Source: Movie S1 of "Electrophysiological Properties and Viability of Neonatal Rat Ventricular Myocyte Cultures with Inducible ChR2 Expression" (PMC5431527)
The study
The authors use a doxycycline-inducible lentivirus to make cultured heart muscle cells from 1-2 day old rats express ChR2-eYFP, a channel opened by blue light, and test how this affects the cells' viability and electrical behaviour.

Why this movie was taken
To examine direct stimulation of the cells with light. The monolayer was infected with ChR2 virus (MOI 40) and treated with bromodeoxyuridine and doxycycline. It was kept in warm Hank's solution (36-37 °C) and filmed in transmitted white light by a CCD camera on a confocal microscope, recording at 30 fps; the grey image shows cell shape and movement, not a fluorescent marker. Blue 470-nm LED pulses of 10-20 ms came from above through an optical fibre, at rates set between 0.5 and 3.1 Hz. A printed label gives the LED condition; the first and last usable frames read "No LED pulses". Single panel; no scale bar or clock seen in those frames, and playback speed relative to real time is uncertain.

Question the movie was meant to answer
How do the cells move without LED pulses and with pulses at different rates?

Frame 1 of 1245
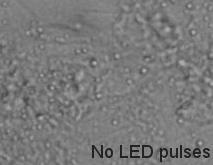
This is a sheet of neonatal rat ventricular myocytes, whose myofibrils shorten when calcium rises. In such cultures, gap junctions pass current between neighbours, so an action potential starting in one place can spread and make the sheet twitch together; many also beat spontaneously. Normally, depolarization opens sodium and then L-type calcium channels, and the calcium entry releases more from the sarcoplasmic reticulum. Doxycycline has been used here to switch on ChR2-eYFP, giving the cells a light-gated cation channel. A 10-20 ms blue pulse should let in enough positive charge to reach threshold, after which the cells' own channels take over. The experiment asks whether beating follows the light, and up to what rate. Bromodeoxyuridine restrains dividing fibroblasts, though some probably remain.

With the LED off, the cells are at their unstimulated baseline. They form a nearly continuous layer in which granule-rich, thicker regions adjoin smooth, thinly spread ones; faint parallel lines in one smooth area may be fibre bundles. The small refractile bodies are probably vesicles or lipid droplets, useful as natural markers of contraction. Transmitted light shows neither ChR2 nor voltage, cell borders are unclear, and one frame cannot tell whether the cells are quiescent or between spontaneous beats.

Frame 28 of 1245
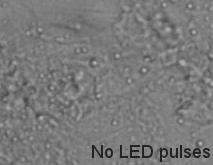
The myocytes sit relaxed for almost all of this interval, then begin to contract with no light at all. Until about three frames before the end, vesicle-like bodies keep their spacing in every region. In the last frame they shift in a coordinated way: bodies in the thin central area move toward one granular neighbour, while that granular region itself pulls away from the thin area. The movement is small but about twenty times the frame-to-frame flicker at rest, so it is the start of a twitch rather than noise.

With the LED off, ChR2 should be mostly closed, so the likely trigger is a spontaneous action potential in some pacemaking group of cells, spreading through gap junctions to the rest. Neonatal ventricular cultures often keep such automaticity, through pacemaker current and sodium-calcium exchange. Peak shortening and relaxation have not yet been reached, and movement alone cannot show where the action potential began.

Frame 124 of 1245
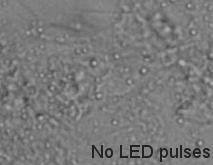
The myocytes beat by themselves here, without light. The contraction that had just begun reaches its peak about three frames later and is almost gone within another nine. After a long rest the sheet twitches a second time, peaking about 53 frames after the first, and again relaxes fully. In both beats, bodies in the thin central area move toward one granular neighbour, that region pulls away from the thin area, and the opposite granular region edges the other way. The two beats match closely in size and pattern, and from about frame 97 to the end the cells are still.

Such all-or-none repeats are what regenerative action potentials in a coupled sheet should give: calcium release and shortening each time, then complete calcium removal. A slow intrinsic pacemaker is therefore active in this culture. Any later claim that light drives the beat must rest on timing, because a twitch as such is no evidence of ChR2 current.

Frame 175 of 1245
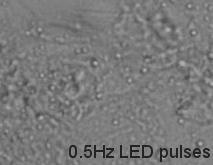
The myocytes now contract in step with light. As the 0.5 Hz setting begins, the whole field brightens in one sampled frame, marking an LED pulse, and thick granular regions brighten most. Three frames later the sheet is already near peak shortening, with the same pattern of pull as in its spontaneous beats, and it has nearly relaxed after about another nine. A second full beat begins 40 frames after the first and is about two-thirds relaxed at the end.

Forty frames for a two-second pulse interval would mean about 20 frames per real second, so shortening follows light within about 0.15 s. That suits ChR2 current, an action potential and calcium release. The spontaneous beats were 53 frames apart, so the earlier arrival also points to light. In other ChR2-expressing neonatal rat sheets, 1-90 ms pulses captured at least ten consecutive beats (PMC4644984). The second pulse would fall between sampled frames, so its timing is inferred. The extra brightness of thick regions might be eYFP fluorescence, but scattering could also cause it.

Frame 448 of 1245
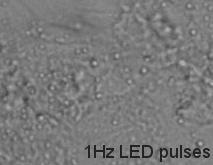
The myocytes beat to two masters in this long interval, light and their own pacemaker. At 0.5 Hz one more beat arrives on the 40-frame schedule; the next comes about two frames early and no flash appears at the due moment, and another follows after only 26 frames, so these last two are probably spontaneous. With the LED off, three more full beats come at irregular gaps of about 30-62 frames, or 1.5-3 s at 20 frames per second. They have the same size and pattern as the light-driven ones, and relaxation between them is complete.

When the 1 Hz setting starts, two beats follow 20 frames apart, and the cells end at rest. The irregular rhythm thus becomes regular at the expected pulse spacing. Probably each ChR2 depolarization reaches threshold before the intrinsic pacemaker can, resetting it. SERCA and sodium-calcium exchange evidently clear calcium within about half a second, so even the shortest gap lets the myofibrils relax.

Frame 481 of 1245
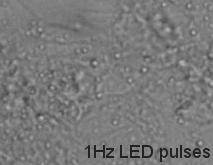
The myocytes follow the 1 Hz light beat for beat. Early in the interval the whole field brightens in one sampled frame; three frames later the bodies in the thin central area are near their full shift toward the usual granular neighbour, and within about ten more they are back. A second identical contraction starts 20 frames after the first and has about a fifth of its shortening left at the end. The repeated pattern suggests that the same cells are excited each time, with calcium cleared well enough between beats to restore their resting length.

Twenty frames is one second at the frame rate implied by the 0.5 Hz beats, so the timing fits one contraction per pulse. Short latency after the flash and spacing equal to the pulse interval both point to ChR2 current as the trigger, in a culture whose own beats come irregularly. The second pulse itself falls between sampled frames, so its link to the second beat rests on timing.

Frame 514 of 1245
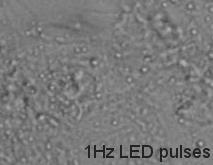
The myocytes keep the steady 1 Hz rhythm, contracting twice more with full relaxation between. They finish relaxing, rest for several frames, and shorten again 20 frames after the previous beat began. After a second rest the field flashes, and three frames later, at the end, the sheet is contracted once more. Each time, bodies in and beside one granular region shift together away from the thin central area, while central bodies move along a different axis, so several contracting cells probably share the load. The repeatability suggests stable calcium release and prompt clearance.

The two contractions again start 20 frames apart, and the second follows directly on a visible pulse. This regularity, in cells that beat unevenly when left alone, favours light as the single source of timing, each pulse resetting the intrinsic pacemaker before it can fire. The thin edge described as taut is lost during this contraction, so residual tension was probably the wrong reading.

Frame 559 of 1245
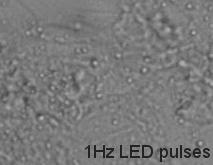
The myocytes relax from the contraction that opened this interval, then beat twice more, 20 frames apart, and at the end are still about 40% shortened on the way down. The paced twitch now has a clear time course at 20 frames per second. Half of the shortening is reached about 0.1 s after a pulse and the peak after 0.2-0.25 s; half is lost by about 0.35-0.4 s, and little more than a tenth remains after 0.6 s. The cells therefore have several tenths of a second at rest before the next action potential, and successive beats neither fuse nor weaken.

The start of each beat stays within a small fraction of a frame of the expected one-second schedule. Spontaneous beats in this culture came at gaps of 1.2-3 s, so such precision argues for one contraction per light pulse. Calcium removal by SERCA and sodium-calcium exchange is evidently fast enough for this rate.

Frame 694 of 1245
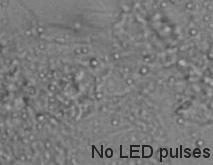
The myocytes go back to their own irregular rhythm once the LED is off. They finish relaxing from the last 1 Hz beat, and no flash appears when the next pulse would be due. About 24 frames after the last paced beat they contract again, and a second beat follows about 65 frames later, or 1.2 and 3.2 s at 20 frames per second. Both are full in size, follow the same path as paced beats and relax completely. The sheet then stays still for the last 40 or so frames.

The pacemaking cells therefore still reach threshold without ChR2 current, and light changes the timing rather than the nature of the twitch. The first unpaced beat comes soon after pacing stops, so one-second pacing did not strongly suppress the intrinsic pacemaker. What disappears with the light is the strict 20-frame spacing, and that is the evidence that the pulses had been setting the beat.

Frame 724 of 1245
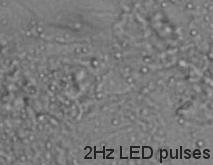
The myocytes beat at 2 Hz from the first pulse. The field flashes as the setting begins, three frames later the sheet is fully contracted, and two more contractions follow at ten-frame spacing, half a second at 20 frames per second. The bodies in the thin central area and its granular neighbours follow the same path as at 1 Hz, and each shift is at least as large. At the end the third beat is relaxing.

The cells no longer have time to rest. At the lowest sampled point between beats about a fifth of the shortening remains, because the relaxation that took more than 0.6 s at the slower rate is cut off by the next action potential. The sodium channels have evidently recovered enough to fire each time, while calcium is not quite cleared from the myofibrils. Halving of the beat interval as the pulse interval halves, right from the first flash, is strong evidence for capture by light.

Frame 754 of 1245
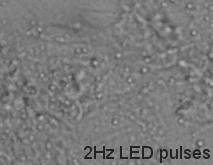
The myocytes keep full-sized contractions at 2 Hz. The field flashes early in the interval and the sheet is near peak shortening three frames later; two more beats follow at ten-frame spacing, and the last is half relaxed at the end. Bodies in the granular region shift away from the thin central area, while bodies on the opposite side move the other way, so cells on both sides probably pull on the thin zone. Peak shortening is as large as, or slightly larger than, at 1 Hz, so the faster rate has not weakened calcium release enough to show.

Relaxation is what gives way: at the lowest sampled point about a quarter of the shortening remains. The next action potential probably arrives while SERCA and sodium-calcium exchange are still lowering calcium. Beats keep to exactly half the 1 Hz interval, which favours one contraction per pulse over an intrinsic pacemaker that has so far been slow and irregular.

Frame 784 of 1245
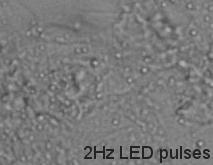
The myocytes hold one contraction per half second through this stretch at 2 Hz. A flash opens the first beat, and two more follow ten frames apart; the last is half relaxed when the interval ends. Bodies and a strand in the granular region beside the thin central area shift away from that area each time, and a body on the far side edges the opposite way. All three beats reach at least the shortening seen at 1 Hz, up to about a tenth more.

The resting length is still not regained: at the lowest sampled point rather more than a quarter of the shortening remains, slightly above the previous stretch. A little tension may therefore be accumulating, as diastolic calcium would if each pulse arrives before clearance is complete. Full-sized twitches on top of it suggest that the sarcoplasmic reticulum refills well and that sodium channels recover between depolarizations.

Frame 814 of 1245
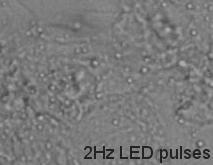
The myocytes keep the 2 Hz rhythm, contracting three more times ten frames apart, the first just after a visible flash. Bodies in the granular region move away from the thin central area and come most of the way back before the next beat. All three contractions are of similar size, about a tenth larger than at 1 Hz. Alternans, the usual cardiac sign of strained calcium cycling, would make every second beat weak and is not seen.

What changes slowly is the floor between beats: about a third of the shortening now remains at the lowest sampled point, compared with about a fifth when 2 Hz began. The peaks creep up by a smaller amount. This fits diastolic calcium, or slowly detaching cross-bridges, building up because each action potential interrupts relaxation, while release per beat stays strong. The unbroken rhythm adds to the case for one-to-one capture by light.

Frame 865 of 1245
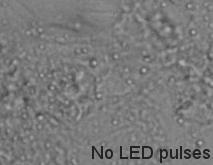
The myocytes contract four more times at 2 Hz before the label turns to LED off. Two whole-field flashes, 30 frames apart, are each followed within three frames by near-peak shortening, and two further beats between them keep the ten-frame spacing. Light, then shortening, is the order expected for ChR2 current, an action potential and calcium release, and it holds at every flash caught here. The beats are still full-sized, with about a third of the shortening left at the lowest point between them.

The end of pacing was probably not recorded continuously. Three frames before the label changes the sheet is still about 70% shortened, and in the first LED-off frame it is already fully at rest. A normal beat needs well over twice that time to relax, so a join between recordings is the likeliest reading. The cells are still to the end, but how quickly the extra tension from 2 Hz pacing dissipated cannot be told.

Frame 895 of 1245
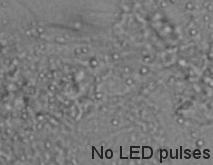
The myocytes stay relaxed after 2 Hz pacing. With the LED off, vesicle-like bodies in the granular regions and the thin central area hold their spacing, with only fine-texture flicker. Three beats would have fallen here at the previous ten-frame rhythm, so the cells do not keep beating at that rate without light. Most probably, ChR2 is closed, the membranes remain below threshold and diastolic calcium is too low to drive shortening.

This culture does beat by itself, but its spontaneous beats have come up to about 65 frames apart, so a pause of this length says nothing against an intrinsic pacemaker. There is no visible sign of after-contractions, which calcium overload can cause after rapid pacing.

The bodies also show no gradual drift, so the residual shortening seen between 2 Hz beats has dissipated; because of the probable join in the recording, its decay was not filmed.

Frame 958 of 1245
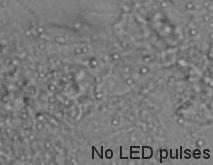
The myocytes beat once on their own in this LED-off interval. A few frames in, bodies in the granular region pull away from the thin central area and those in the thin area move toward it, reaching the size of an ordinary beat within about three frames and relaxing within about nine more. No flash precedes the twitch. For the following 45 or so frames the sheet is still, and its bodies lie almost exactly where they did before.

The beat has the same pattern and amplitude as both paced and earlier spontaneous ones, so an action potential probably started in a pacemaking group and spread through the sheet. Sodium channels and calcium stores therefore work normally after 2 Hz pacing. The unchanged resting position after the twitch shows that calcium is cleared completely when the cells are given time. The long stillness that follows fits the slow, irregular intrinsic rhythm seen whenever the light is off.

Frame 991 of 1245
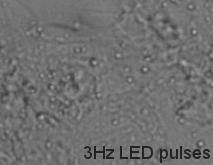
The myocytes contract about five times in this first stretch at 3 Hz, from the very first pulse. The field brightens in part as the label changes and flashes fully about six frames later. Shortening rises and falls every 6-7 frames, one third of a second at 20 frames per second, which is one contraction per expected pulse. Each peak reaches the same or slightly greater shortening than a slow beat, with the same pattern of pull across the thin central area.

The cells no longer approach rest between beats. At the lowest points about half of the shortening remains, so bodies seem to step to a new position and stay there when they are really oscillating around a half-contracted state. The next action potential arrives when relaxation is barely half done, and calcium probably stays raised enough to keep cross-bridges attached. The slightly dimmer field between flashes is probably the camera or display reacting to the light, and does not affect this reading.

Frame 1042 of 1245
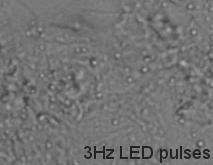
The myocytes follow 3 Hz light with one contraction per pulse. Over this interval seven or eight beats fall 6-7 frames apart, and whole-field flashes, where sampled, come at the low point just before the next shortening. If every second pulse failed, the rhythm would be about 13 frames; instead every cycle is there, so the sodium channels recover in the third of a second between pulses. Peak shortening is about a tenth greater than in a slow beat.

The twitch riding on this is smaller: the sheet relaxes only to about half-shortened before contracting again, so the movement per beat is roughly 60% of that at 1 Hz. The small excursions therefore reflect incomplete relaxation rather than weak contraction. SERCA and sodium-calcium exchange probably cannot lower calcium far enough in the time available, leaving sustained tension. Movement cannot separate raised diastolic calcium from slow cross-bridge detachment.

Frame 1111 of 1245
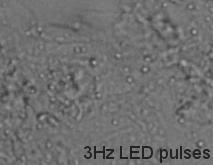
The myocytes sustain 3 Hz, contracting about ten times in this interval at 6-7 frames per beat. The three flashes caught here all fall at the low point between contractions, as they should if each pulse triggers the next. Shortening still peaks at or slightly above that of a slow beat and falls back only to about half, much as in the stretch before, so residual tension has reached a plateau. Calcium entry and removal have probably come into balance at a higher diastolic level.

Successive beats seem to differ very slightly, alternately by about 4%. That could be the mildest trace of alternans, which appears when calcium cycling or repolarization has not fully recovered from one beat to the next, but so small a difference is tentative. What matters more is that no beat is dropped: one-to-one capture continues through some three seconds of pacing at this rate, at the cost of nearly continuous partial contraction.

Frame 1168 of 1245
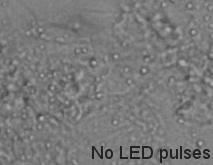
The myocytes leave 3 Hz pacing without relaxing cleanly. After two more flashes and a last full contraction, shortening falls within about six frames to a third of a beat and then hangs there for nearly a second, before dropping to about a fifth by the end. The leftover displacement only partly resembles the pattern of a normal beat, so some cells probably stay shortened longer than others as calcium clears slowly.

During this recovery, separate groups twitch out of step. First, bodies around the thin central area draw toward its margin with one granular region; about nine frames later, bodies in the opposite granular region shift while the thin area is only finishing its return. Neither resembles the sheet-wide beat, and no light pulse precedes them. Local calcium release in overloaded cells is a likely cause, but failed spread of small action potentials would look similar. The field brightens gradually again over about two seconds, as a camera or display recovering from the flashes would, so no join is needed.

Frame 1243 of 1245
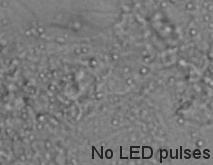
The myocytes end the movie unable, for now, to beat as one sheet, while local groups still twitch without light. Just after the interval opens, bodies around the thin central area again draw toward its margin with one granular region, with the same pattern as the first twitch after pacing. About 48 frames later bodies in both granular regions shift, while the central ones move least, and they are almost back three frames later. In this second twitch the granular region that hardly moves in paced beats shifts about three times as far, perhaps because its neighbours no longer pull against it.

The sarcoplasmic reticulum can release calcium spontaneously as well as after an action potential (PMC6062622), and loading by rapid pacing would favour this. Localized excitation that fails to spread is the alternative. No sheet-wide beat appears in 75 frames, nearly four seconds and longer than any earlier spontaneous pause, so the pacemaker may be suppressed after 3 Hz. The remaining displacement shrinks, but the resting positions do not quite match those before pacing.

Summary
Neonatal rat myocytes here beat both on their own and in response to blue light. With the LED off, the sheet contracts irregularly, about every 24-65 frames (peaks near 31, 84, 305, 367, 398, 580, 643 and 904). Under light it contracts at the pulse rate: every 40 frames for three beats at 0.5 Hz, then every 20, 10 and 6.7 frames at 1, 2 and 3 Hz. Paced and spontaneous beats share one pattern and size, as expected if light triggers the cells' own action potential and calcium release. Only movement is visible.

These spacings mean that the movie holds about 20 frames per real second; shown at 30 fps it would run 1.5 times life speed. Flashes appear only when a pulse falls on a sampled frame, and each is followed by near-peak shortening about three frames later.

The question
Yes, for the most part. Without pulses the cells beat slowly and unevenly, about once every 1.2-3.2 s. At 0.5 Hz three beats fit the light, and then spontaneous beats intrude. At 1 Hz capture is one-to-one with nearly complete relaxation (411-568). At 2 Hz it is one-to-one from the first pulse (697-853), with full-sized peaks, but the shortening left between beats rises from about a fifth to a third. At 3 Hz (960-1123) every pulse still gives a contraction, peaking slightly above a slow beat, but the cells relax only halfway, so movement per beat falls to about 60%. The stop after 2 Hz was probably not filmed: the sheet goes from 70% shortened to rest within three frames at 853-856, which suggests a join.

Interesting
After 3 Hz, the sheet stays partly shortened for about a second, and separate groups of cells twitch alone (1141, 1150, 1171, 1219), with no sheet-wide beat for nearly six seconds. Rapid pacing may have overloaded calcium stores while suppressing the pacemaker or conduction. Sure of the motion, unsure of the cause. Simultaneous voltage and calcium imaging would separate local calcium release from blocked action potentials.

Resting tension rises with rate, while peaks do not fall. Relaxation, not triggering, seems to be the limit at 3 Hz. Fairly sure. Measuring diastolic calcium, with and without slowing SERCA, would test this. A 4% beat-to-beat alternation at 3 Hz is tentative.

Cells on both sides pull on the thin central area, which is stretched at one edge and shortened near the other. It may hold fibroblasts or poorly developed myocytes, but lone twitches at its margin suggest contractile cells there. Staining for α-actinin and vimentin would tell.

One vesicle-like body in the thin area ends nearer the granular cells on one side than in frame 1, while neighbours return almost exactly (958, 1243). Organelle transport or cytoskeletal remodelling could do this; tracking it with and without nocodazole would test this.

